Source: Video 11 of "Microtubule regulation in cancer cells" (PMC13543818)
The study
The author uses quantitative live-cell imaging of microtubules in cancer cell lines and patient-derived material to ask how microtubule regulation relates to drug response and resistance. Patient-derived organoids are used to look at tubulin-binding drugs outside the body.

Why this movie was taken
It shows cells of a human primary colon cancer organoid in connection with 2 nM vinorelbine, a tubulin-binding drug. The cells express EB1ΔC-2xEGFP, a truncated EB1 that transiently binds growing microtubule plus ends and appears there as small bright comets. Single greyscale panel, no labels, clock or scale bar. Methods for organoids: time-lapse spinning-disc confocal, 60× water-immersion objective, one image every 0.5 s for about 1 min (the file has 121 frames). Pixel size and time since drug addition are not given. There is no caption; the match rests on file name and text. The text implies filming after treatment, but does not say so explicitly for this file; no untreated movie is shown alongside.

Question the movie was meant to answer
How do EB1 comets look and behave in the cells of a colon cancer organoid exposed to vinorelbine?

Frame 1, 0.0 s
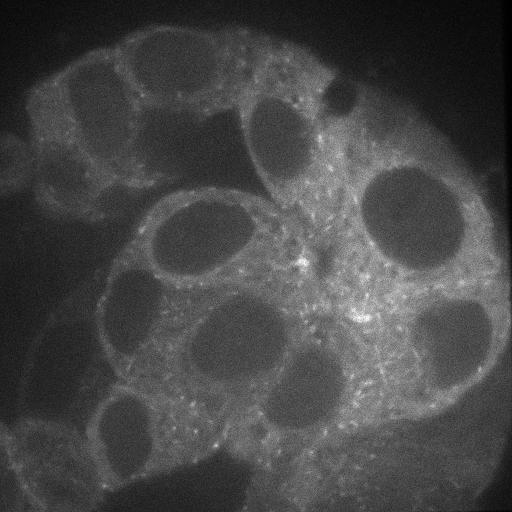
The organoid is a cluster of colon cancer epithelial cells whose microtubules keep growing and shrinking at their plus ends, supporting transport, cell polarity and, in mitosis, the spindle. GTP-tubulin adds to a growing end and hydrolyses its nucleotide shortly after; EB1 recognises this young cap and leaves as the lattice matures. EB1ΔC-2xEGFP therefore marks ends that are growing and fades from those that pause or shrink. Vinorelbine binds between tubulin dimers. Low vinca doses act differently in other cells: about 1 to 2 nM vincristine barely changed growth in one glioblastoma line but slowed it by about 30% when EB1 was overexpressed (PMC4350359), and vinflunine, a close relative of vinorelbine, raised dynamics yet shortened EB1 comets in endothelial cells (PMC3672205). So the question is whether and how growth persists here at 2 nM.

Many microtubules appear to have growing ends now, because short EB1 spots and streaks fill the cytoplasm of most cells over a diffuse unbound pool, although only motion can prove growth. The cells are in interphase: smooth nuclei exclude the probe, and no spindle is evident. Most nuclei sit toward the outside, around an interior where two intense EB1 clusters lie, probably centrosomes or apical nucleation sites, where many new ends would start close together. A small dark gap beside one could be a narrow lumen. Cells differ in brightness, probably from uneven probe expression and depth. Without an untreated organoid, no drug effect can yet be assigned.

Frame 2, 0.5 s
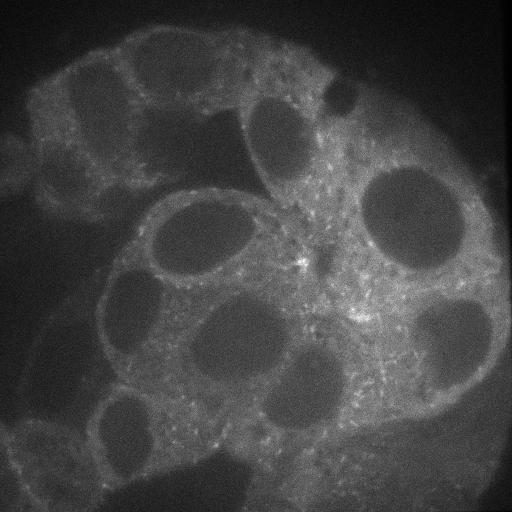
The microtubules probably kept assembling through this half second, but the interval is too short to prove it. In other interphase cells plus ends grow at about 0.1 to 0.3 µm per second, so an EB1 comet should advance less than its own length between these frames. Most spots that can be matched, including the one against the large nucleus, have barely moved. Others brighten, fade or shift slightly, which could mean growth, movement through the focal plane or noise.

The two intense EB1 clusters hold their positions while individual comets within them remain unresolved. This fits anchored sites where new ends keep forming, and weakly supports the centrosome or apical-site reading, although a static accumulation would look the same. The faint line near the lower nuclei persists, perhaps a microtubule or bundle with weak EB1 along its lattice. Slowing by vinorelbine cannot be judged yet.

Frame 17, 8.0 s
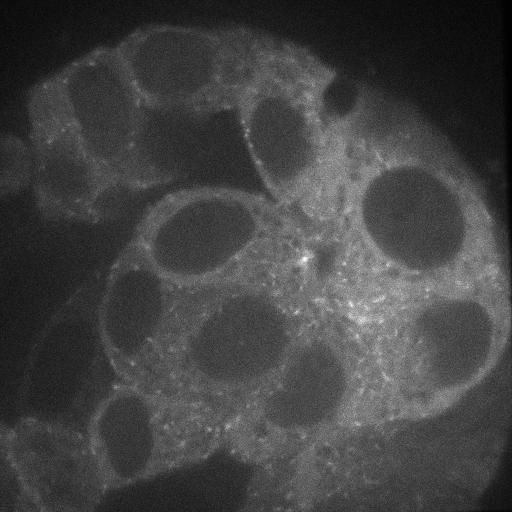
Plus ends are growing in these cells despite the vinorelbine. Across the half-second images, many EB1 comets can be followed along nearly straight paths, often for about 4 s, before they fade. They advance each second by about one-fiftieth of the large nucleus's width, which would be roughly 0.2 to 0.3 µm per second if that nucleus is 10 to 12 µm wide. Over 7.5 seconds most comets have been replaced by others at new positions, while nuclei and cell outlines stay nearly still, so cell movement cannot explain the turnover. EB1ΔC-2xEGFP follows caps that advance, then leaves as ends pause, shrink or exit the optical plane.

The two EB1-rich sites persist while their contents rearrange. The one beside the dark gap brightens with short arms around 4 to 5.5 seconds, then dims; the other loosens from a compact patch into several streaks. That favours local, repeated growth, probably from centrosomes or apical sites, over a static aggregate. A smaller patch between them lights up from about 1.5 to 4 s and fades, perhaps a third growth site or comets crossing.

The line near the lower nuclei is no longer distinct, which weakens my stable-bundle reading; it may have been comets briefly aligned.

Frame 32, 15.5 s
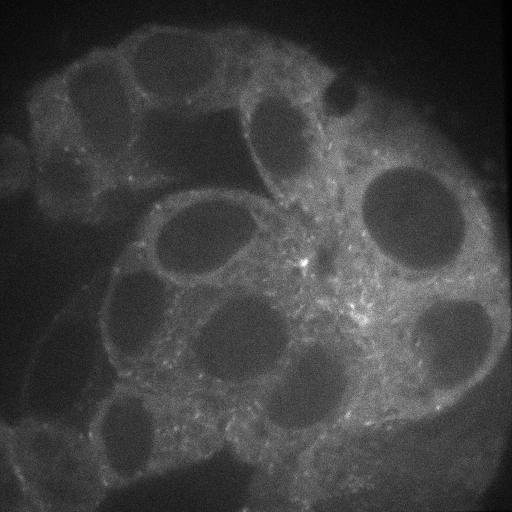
Microtubule growth continues across the organoid, with no sign of comets dying out over these seconds. EB1ΔC comets are again largely replaced in the cytoplasm, and a few now lie along the lower border of the large right-hand cell region, so some growing ends probably reach the cortex.

The EB1-rich site beside the dark gap loosens into short arms around 9 s, dims to its lowest at about 10 s, then condenses into a compact, brighter spot by 13 s. From about 8 to 15 s, EB1 comets also travel away from it into the cytoplasm on the side opposite the gap. New ends leaving an anchored organising centre, probably a centrosome, explain this better than a passing cluster would. The neighbouring site keeps rearranging its streaks. Between them, the smaller patch seen at 1.5 to 4 s returns, brightest at about 10 to 12 s, and disperses by 15.5 s. Its reappearance in nearly the same place hints at a third growth site, although comets crossing or a structure moving through focus would look similar.

Slight changes in nuclear outlines indicate small focus or tissue shifts, so sparser comets in the upper-left cells cannot be credited to vinorelbine.

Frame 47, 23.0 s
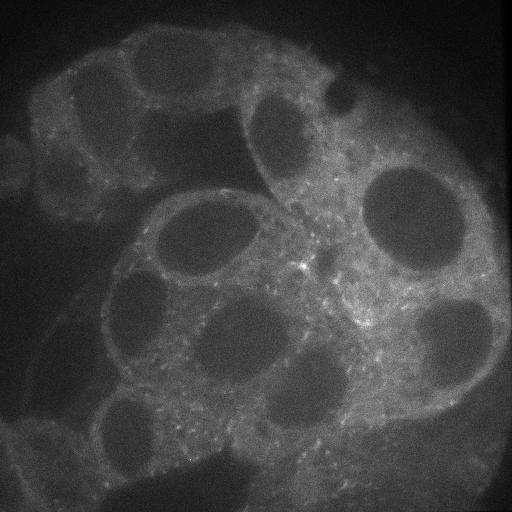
Microtubules keep sprouting from the site beside the dark gap. Its short EB1 arms change direction: elongated at 17 s, two-lobed at 18 s, dimmer at about 20 s and star-like by 22 s. Comets again travel outward from it between about 16 and 23 s, into the cytoplasm away from the gap. This radial, renewing pattern strengthens the reading of an anchored centrosome or apical organising site. Growth there looks fairly continuous, since arms tilting through the focal plane could produce the brightness swings.

The second EB1-rich site changes from scattered streaks to a curved rim by 22 to 23 s, as a sharper brightness step appears along its edge, probably the border with a dimmer cell. The two sites may therefore belong to different cells. A small spot also appears beneath the gap.

Comets elsewhere keep turning over with no measurable change in shape or speed. In other epithelial cells, comet length rises with growth rate (PMC13322201), so this gives no sign that vinorelbine is slowing growth progressively, although a constant effect already in place would not show.

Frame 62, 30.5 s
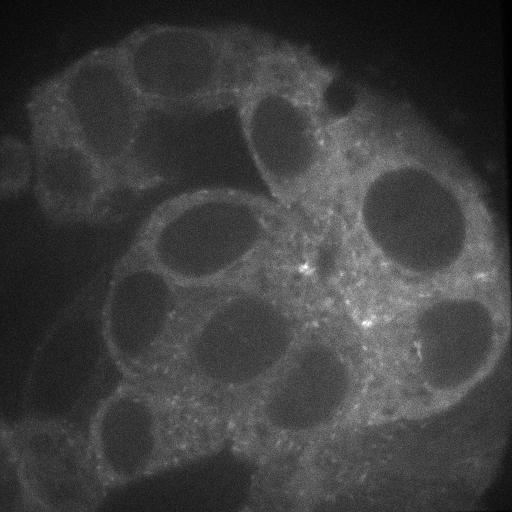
The second EB1-rich site now begins to look like the one beside the dark gap. Its curved rim at 23 to 24 s gathers into a compact bright spot by about 26.5 s, which then holds its place to 30.5 s while its small projections change. This makes a second anchored organising centre more likely, perhaps a centrosome in a neighbouring cell, although comets around it run in mixed directions and do not clearly radiate from it. The first site stays bright and again sprouts short arms by 30.5 s.

Growing ends also seem to follow shared tracks: EB1 streaks line up beside the lower nucleus at 28 to 29 s, then fade, and comets between the dark gap and the large nucleus travel in the same direction, away from the second site. From about 29.5 s an irregular, forked bright streak forms against the lower right nucleus. It could be several ends growing along the envelope, but a membrane fold or a deforming vesicle pressed against the nucleus is as likely.

Comets in the lower cells look fainter at 30.5 s. Focus could explain this, so it is not evidence that vinorelbine is stopping growth. Steady bleaching also dims all cells slightly.

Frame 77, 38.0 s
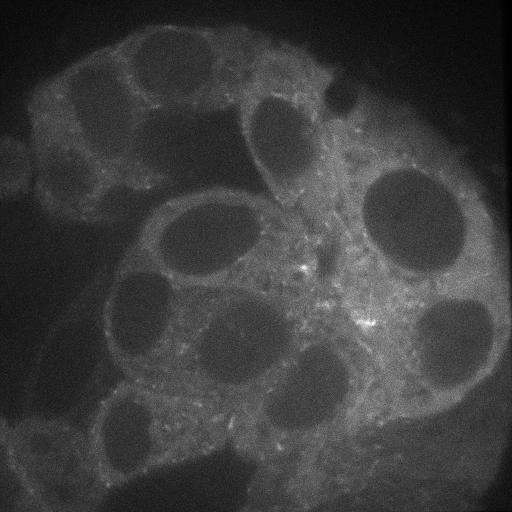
Microtubules are still growing around both organising sites, but the balance between them has shifted. EB1 at the second site spreads from a compact spot into a patch with a curved arm by 33 to 34 s, then flattens into a short bar by 37 to 38 s. This could reflect new ends leaving in opposite directions, although two neighbouring centrioles or a tilted array could look similar. The site beside the gap keeps its place but loses arms and dims after 35.5 s. The smaller patch between them returns from about 32.5 to 38 s and extends two diverging arms at 34.5 to 36 s, which favours a recurring growth site over crossing comets.

Between the gap and the large nucleus, an EB1 comet advances along a nearly straight path through most of this interval, away from the second site, so some ends grow for many seconds without losing their cap.

The streak against the lower right nucleus rounds up into a spot by 32 s and is gone by about 33 s. That excludes a stable bundle, but rounding up fits a fold or vesicle leaving focus as well as growing ends. Comets in the lower cells become plentiful again by 33 to 34 s, so their earlier fading was probably due to focus, not lasting vinorelbine arrest.

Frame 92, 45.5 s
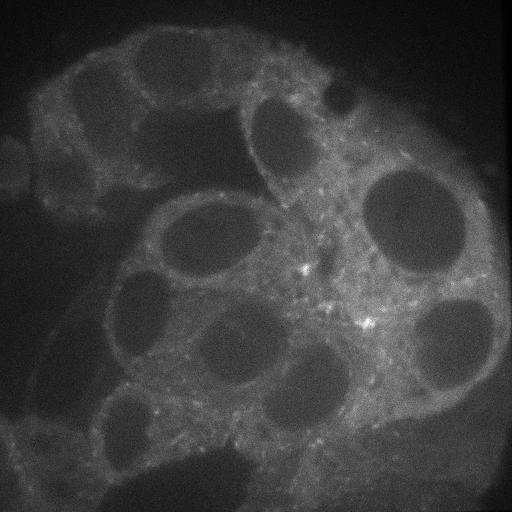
Both EB1-rich sites persist, and the one beside the gap keeps producing growing microtubule ends. Side arms appear there at 40 to 41.5 s as comets leave into the cytoplasm; its EB1 then gathers into a bright compact spot by 43 s and shows short projections again by 45.5 s. Its earlier fading was therefore no lasting loss of growth under vinorelbine. The second site changes from a bar to a wedge, then a bar again, and ends as a compact focus with side projections, as might occur if ends keep leaving an anchored centre in changing directions.

The patch between them condenses at 42 to 43 s and then breaks into small spots. It has now lit up repeatedly in nearly the same place, which favours a recurring growth site, perhaps another cell's centrosome near the focal plane.

Away from the centres, a second comet travels between the gap and the large nucleus from about 37 to 45 s, along nearly the same route and in the same direction as the one before it, so growing ends probably share a track there. EB1 streaks line the nucleus below the second site at 42 to 44 s and weaken by 45.5 s. Comets also form a row between the two right-hand nuclei, but they move along it both ways, so it is a shared route rather than one-way growth to the cortex. A faint line crossing the central nucleus may be an envelope fold.

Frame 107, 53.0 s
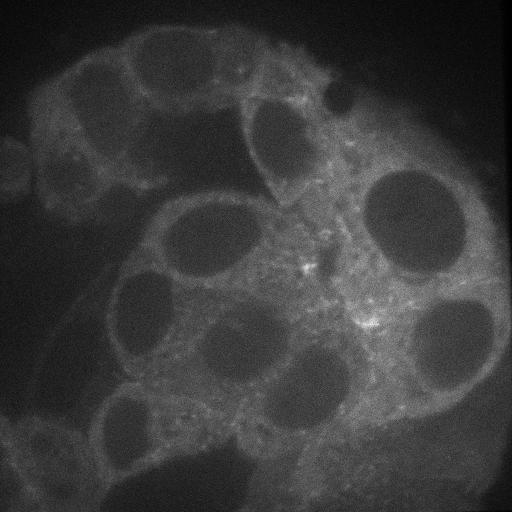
Vinorelbine has not visibly stopped microtubule initiation or growth near the organising sites. EB1 at the second site spreads from a compact spot at 48 s into a wide, shallow arc with thin upturned arms by 49 to 50.5 s, then partly gathers again. Ends may have left in opposite directions while new ones started behind them. The site beside the gap shrinks around 49 s, then regains star-like arms by 52 s.

EB1 in the patch between them stretches into a row of short streaks from about 47.5 s, brightest near 49.5 s, and has largely gone by 53 s. A row fits ends passing along a shared track or cell border as well as local nucleation, so my recurring-centrosome reading is now less secure.

The comet row between the right-hand nuclei weakens only slightly, as expected for a route still in use. Comets in the lower and upper-left cells become sparser by 50 to 53 s, but nuclear outlines change too: the central nucleus has been shrinking in section, so the plane is cutting these cells differently. A focus shift therefore remains likelier than drug arrest.

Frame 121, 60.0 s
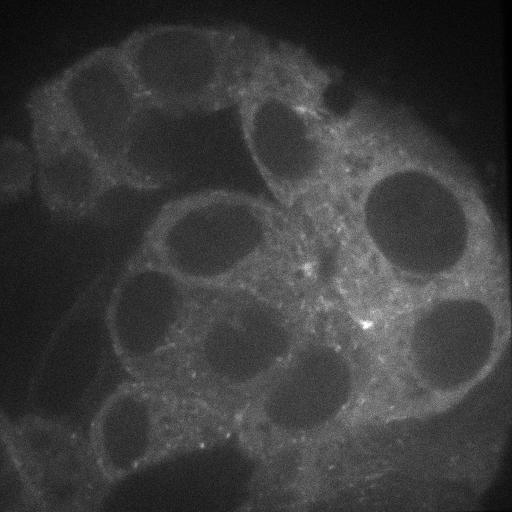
Microtubules are still growing throughout the organoid at the end of the minute, so 2 nM vinorelbine has not abolished plus-end assembly. Tracked comets move as fast as in earlier intervals, without progressive slowing. Comets in the lower and upper-left cells become distinct again from 54 to 56.5 s, confirming that their sparseness at 53 s was no lasting arrest. By 60 s several EB1 spots lie along the lower cells' edge, where growing ends probably reach the cortex.

EB1 at the second site draws in from its wide arc to a compact, bright focus by 56.5 s, its brightest state in the minute relative to its surroundings, and stays there. More growth could explain this, but so could the site moving into focus. The site beside the gap stays in place but dims after 57.5 s, within its earlier fluctuations. Streaks and spots reappear between them at 55.5 to 59 s, so traffic and local nucleation both remain possible. Short streaks also gather beside the smaller nucleus near the organoid's upper edge by 59 to 60 s.

Steady growth within the minute does not rule out a constant slowing or comet shortening already set by the drug. That needs an untreated organoid and a known scale.

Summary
In these interphase colon cancer cells, microtubules grow by adding GTP-tubulin. EB1ΔC-2xEGFP binds each young cap briefly, so its comets mark growing ends. Comets advance along nearly straight paths, often for about 4 s, covering about one-fiftieth of the large nucleus's width each second, with little change in speed from 0 to 60 s. By 8 s most have been replaced at new positions. Comets in the lower and upper-left cells look sparse around 50 to 53 s, and the lower ones fainter around 30 s, but both recover within seconds, so focus changes are likelier than arrest.

Two EB1-rich sites in the interior persist throughout. The one beside the dark gap repeatedly forms short arms, as at 22, 30.5 and 52 s, and about four in five tracked comets near it move outward, so it is very probably a microtubule-organising site. The other changes from loose streaks at 8 s to a compact focus at 26.5 to 30.5 s, spreads into an arc at 49 to 50.5 s, and is compact and brightest at the end. Comets around it run in mixed directions, so its role is less certain. A smaller patch between them lights up repeatedly. Some comets also line nuclei, cell borders and the cortex. No spindle is evident.

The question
The movie answers this partly. In an organoid linked to 2 nM vinorelbine, EB1 comets appear as small spots and short streaks, abundant in the cytoplasm and concentrated at two interior sites. Their directed movement shows that plus-end assembly persists throughout. All cells dim by about a fifth to a quarter from bleaching; allowing for that, I see no lasting loss of comets in the right-hand and lower cells and no progressive change in their shape or speed. In the dim upper-left cells a small decline cannot be separated from focus.

The movie cannot show whether vinorelbine has already slowed growth, shortened comets or reduced their number. That needs an untreated organoid filmed the same way, the pixel size and the time since drug addition. Persistent growth does not by itself show drug resistance: in other cells, low vinca doses changed growth in ways that depended on cell type and EB1 level (PMC3672205, PMC4350359), so the EB1-based probe itself could matter.

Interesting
1. Two EB1-rich sites lie in the interior, one beside a dark gap, while most nuclei sit outward (0 to 60 s). Some apical–basal organisation may survive in this tumour. I am fairly sure that the gap-side site organises microtubules, because comets leave it, only moderately sure of the other, and unsure whether either is centrosomal. Staining for pericentrin, γ-tubulin, CAMSAP3 and an apical marker would test this.

2. Growing ends share routes. Between the gap and the large nucleus, comets follow one another along nearly the same path and in the same direction (about 27 to 40 s and 37 to 45 s), so ends may grow along existing microtubules. In the row between the right-hand nuclei they move both ways. I have moderate confidence in the first and low to moderate in the second. Imaging EB1 with labelled tubulin and membrane in three dimensions would test it.

3. The nucleus at the left of the interior shifts inward by about an eighth of the large nucleus's width between 0 and 60 s, more than the right-hand nuclei do, and the two EB1-rich sites shift slightly too. The central nucleus's section shrinks by about a third, so drift through focus over curved surfaces probably contributes, although slow cell or nuclear movement remains possible. Longer z-stacks with fixed reference beads, with and without myosin inhibition, would separate these.

